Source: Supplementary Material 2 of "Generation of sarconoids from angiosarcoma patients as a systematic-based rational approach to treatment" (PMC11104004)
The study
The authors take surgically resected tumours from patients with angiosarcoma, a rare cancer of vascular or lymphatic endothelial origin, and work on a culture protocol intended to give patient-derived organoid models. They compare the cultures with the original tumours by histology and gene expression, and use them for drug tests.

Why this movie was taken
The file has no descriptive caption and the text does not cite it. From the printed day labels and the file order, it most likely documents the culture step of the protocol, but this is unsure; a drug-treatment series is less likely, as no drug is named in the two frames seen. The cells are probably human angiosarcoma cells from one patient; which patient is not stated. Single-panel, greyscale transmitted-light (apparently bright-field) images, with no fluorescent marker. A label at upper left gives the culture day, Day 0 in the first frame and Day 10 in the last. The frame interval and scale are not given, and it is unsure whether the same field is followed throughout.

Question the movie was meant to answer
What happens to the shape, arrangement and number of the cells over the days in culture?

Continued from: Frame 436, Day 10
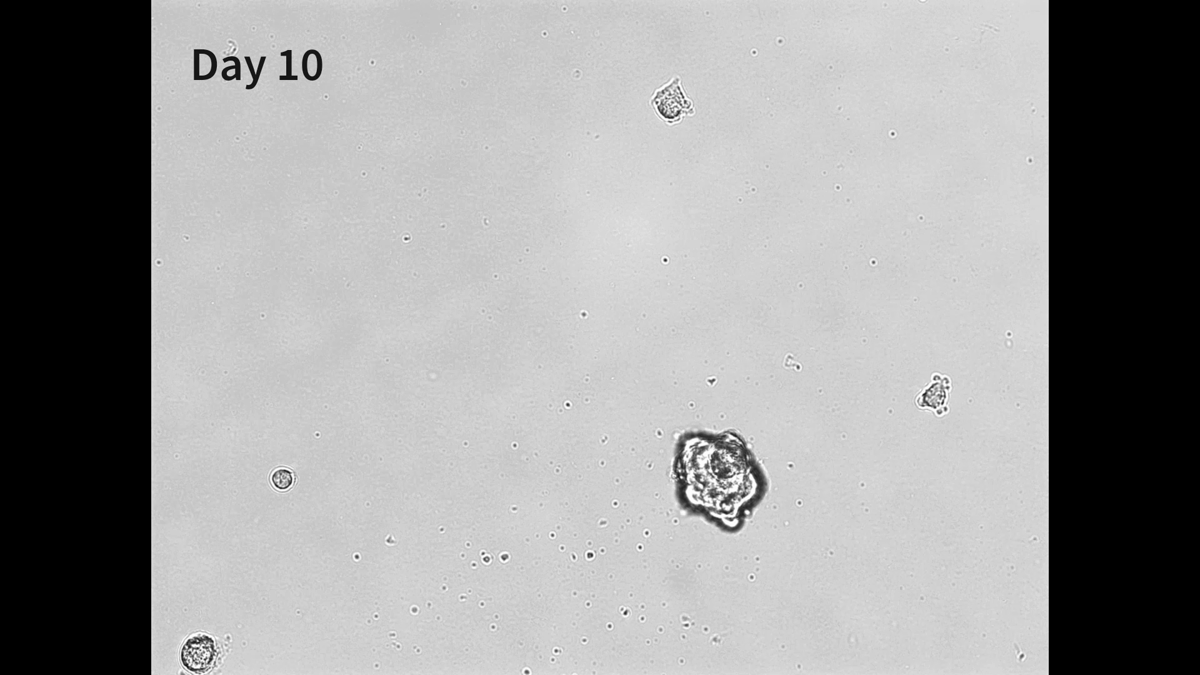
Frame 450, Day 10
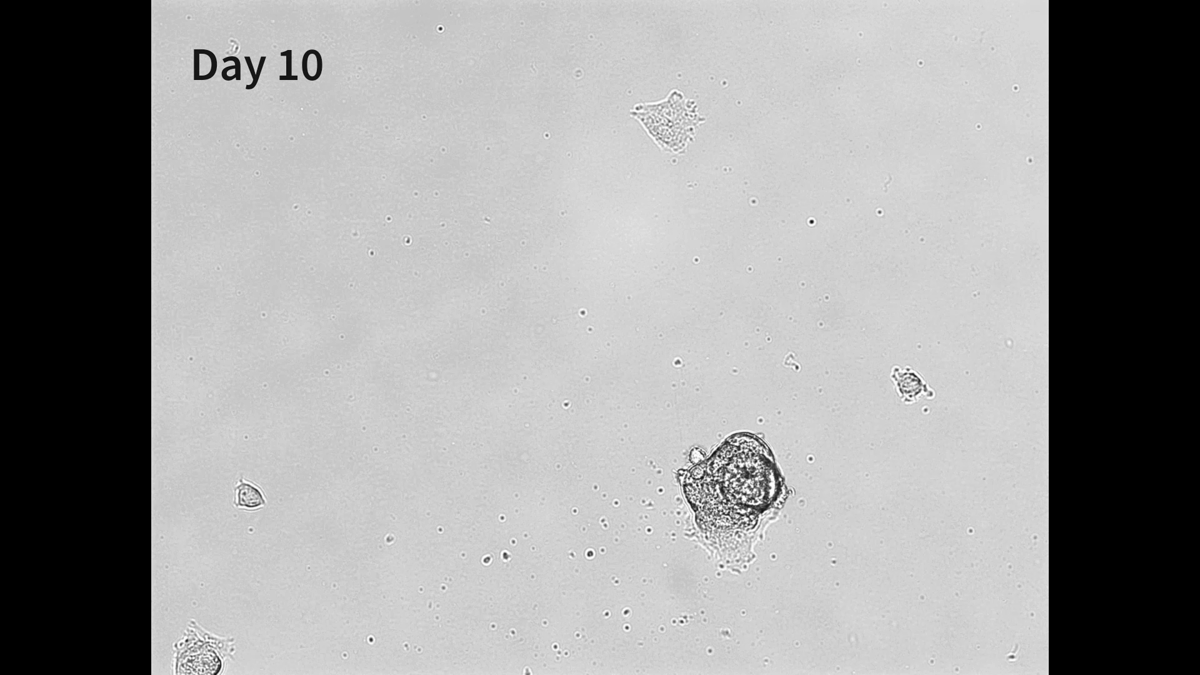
The aggregate has gripped the substrate again and is relaxing outward: a thin, ragged fan now spreads from its lower side, and the body has settled into a rounded, dense dome beside a flatter granular lobe. Integrin adhesion and actin-driven protrusion have probably returned at that edge, while junctions hold the core. The wider footprint and loss of the thick, dark rim fit flattening rather than growth, though a focus change may contribute. The curved boundary around the dome could be stacked cells or a cavity; a lumen is unproven. Small round bodies at the upper left rim may be blebs or loosening cells.

Most single cells spread in the same recorded step: the upper one flattened, the left ball became pointed, and the lower left ball put out a fringed skirt, so its loose hold was temporary. The right cell alone stays compact and blebbed. Because many had contracted together before, a shared cue such as a medium change or cooling during handling is possible, alongside each cell's own cycling.

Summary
These cells, probably angiosarcoma cells, assemble by balancing three things: grip on the substrate, adhesion to neighbours and actomyosin pull. These molecular causes are inferred, since nothing is labelled. At Day 0 roughly thirty to forty cells lay flat in loose patches, with one taut strand, and they kept breaking and remaking contacts. By Day 2 they formed a branched arrangement, and around Day 4 long endothelial-like cords, while the area they covered grew. Around Day 6 the cords merged into a thick band, then a hub with radiating arms, covering about twice the Day 0 area. At Day 8 the hub took in nearby cells, gathered into a star-shaped aggregate, reopened into flat fans, and drew together again. Between one image and the next, as the label turned to Day 10, it collapsed into one dense, rounded body on less than a third of its former footprint. About ten images carry each later two-day label, so this step probably took about five hours. Cohesion and contraction had probably overcome substrate grip. That body then moved as a unit, alternately rounding up and sending out fans, so compaction stayed dynamic. It ended partly spread, with a dense dome and a ragged fan on the substrate.

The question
The movie answers this partly. Shape and arrangement are clear: flat cells in loose patches (Day 0) become a branched network (Day 2), a star-shaped, joined mass (Day 8), then a compact, organoid-like aggregate with a few single cells outside (Day 10). Matching debris and groups support one field, although the path of the collapse fell between two images. Number is not settled. Rough counts give about 38 cells at Day 0 and about 44 at Day 4, too close to separate division from migration and counting error, so much of the larger covered area comes from spreading. Two smooth touching balls near the first label change are the best division candidate, but no daughters were followed, and several other round pairs were better explained by neighbours rounding together. Cells also crossed the field edge, possibly died, and became uncountable once stacked. The small final footprint fits gathering of existing cells, with some loss possible. Whether the aggregate grows, contains a lumen or resembles the tumour cannot be judged.

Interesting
First, the Day 10 aggregate travels as one body, up to nearly its own width between successive images, and seems to alternate between gripping and rounding. This could be collective migration, but drift or rolling is possible. I am confident of the displacement, less so of active motility. Frequent imaging with labelled actin, with integrin or myosin inhibition, would test it.

Second, rounding and blebbing are often reversible. A vacuole-bearing cell on Day 0 balled up, respread and joined a cord, and another, between the Day 6 and Day 8 labels, blebbed, respread and rejoined the network. Neighbour contact may support spreading or survival. Confidence is good for reversibility and low for the contact effect. Single-cell tracking with caspase and membrane-integrity dyes, comparing isolated and joined cells, would test it; medium-change records would check for a shared cue.

Third, clear round vacuoles persisted inside joined cells from Day 0 to Day 8. Angiosarcoma cells in patient samples can show intracytoplasmic lumina or vacuoles, and also cell-in-cell figures [PMC10297340], so small lumina, engulfed cells and stress vacuoles are all possible. I am sure they persist, unsure of their identity. Confocal imaging with CD31, podocalyxin, lysosomal and membrane markers, plus a fluid tracer, would distinguish these.

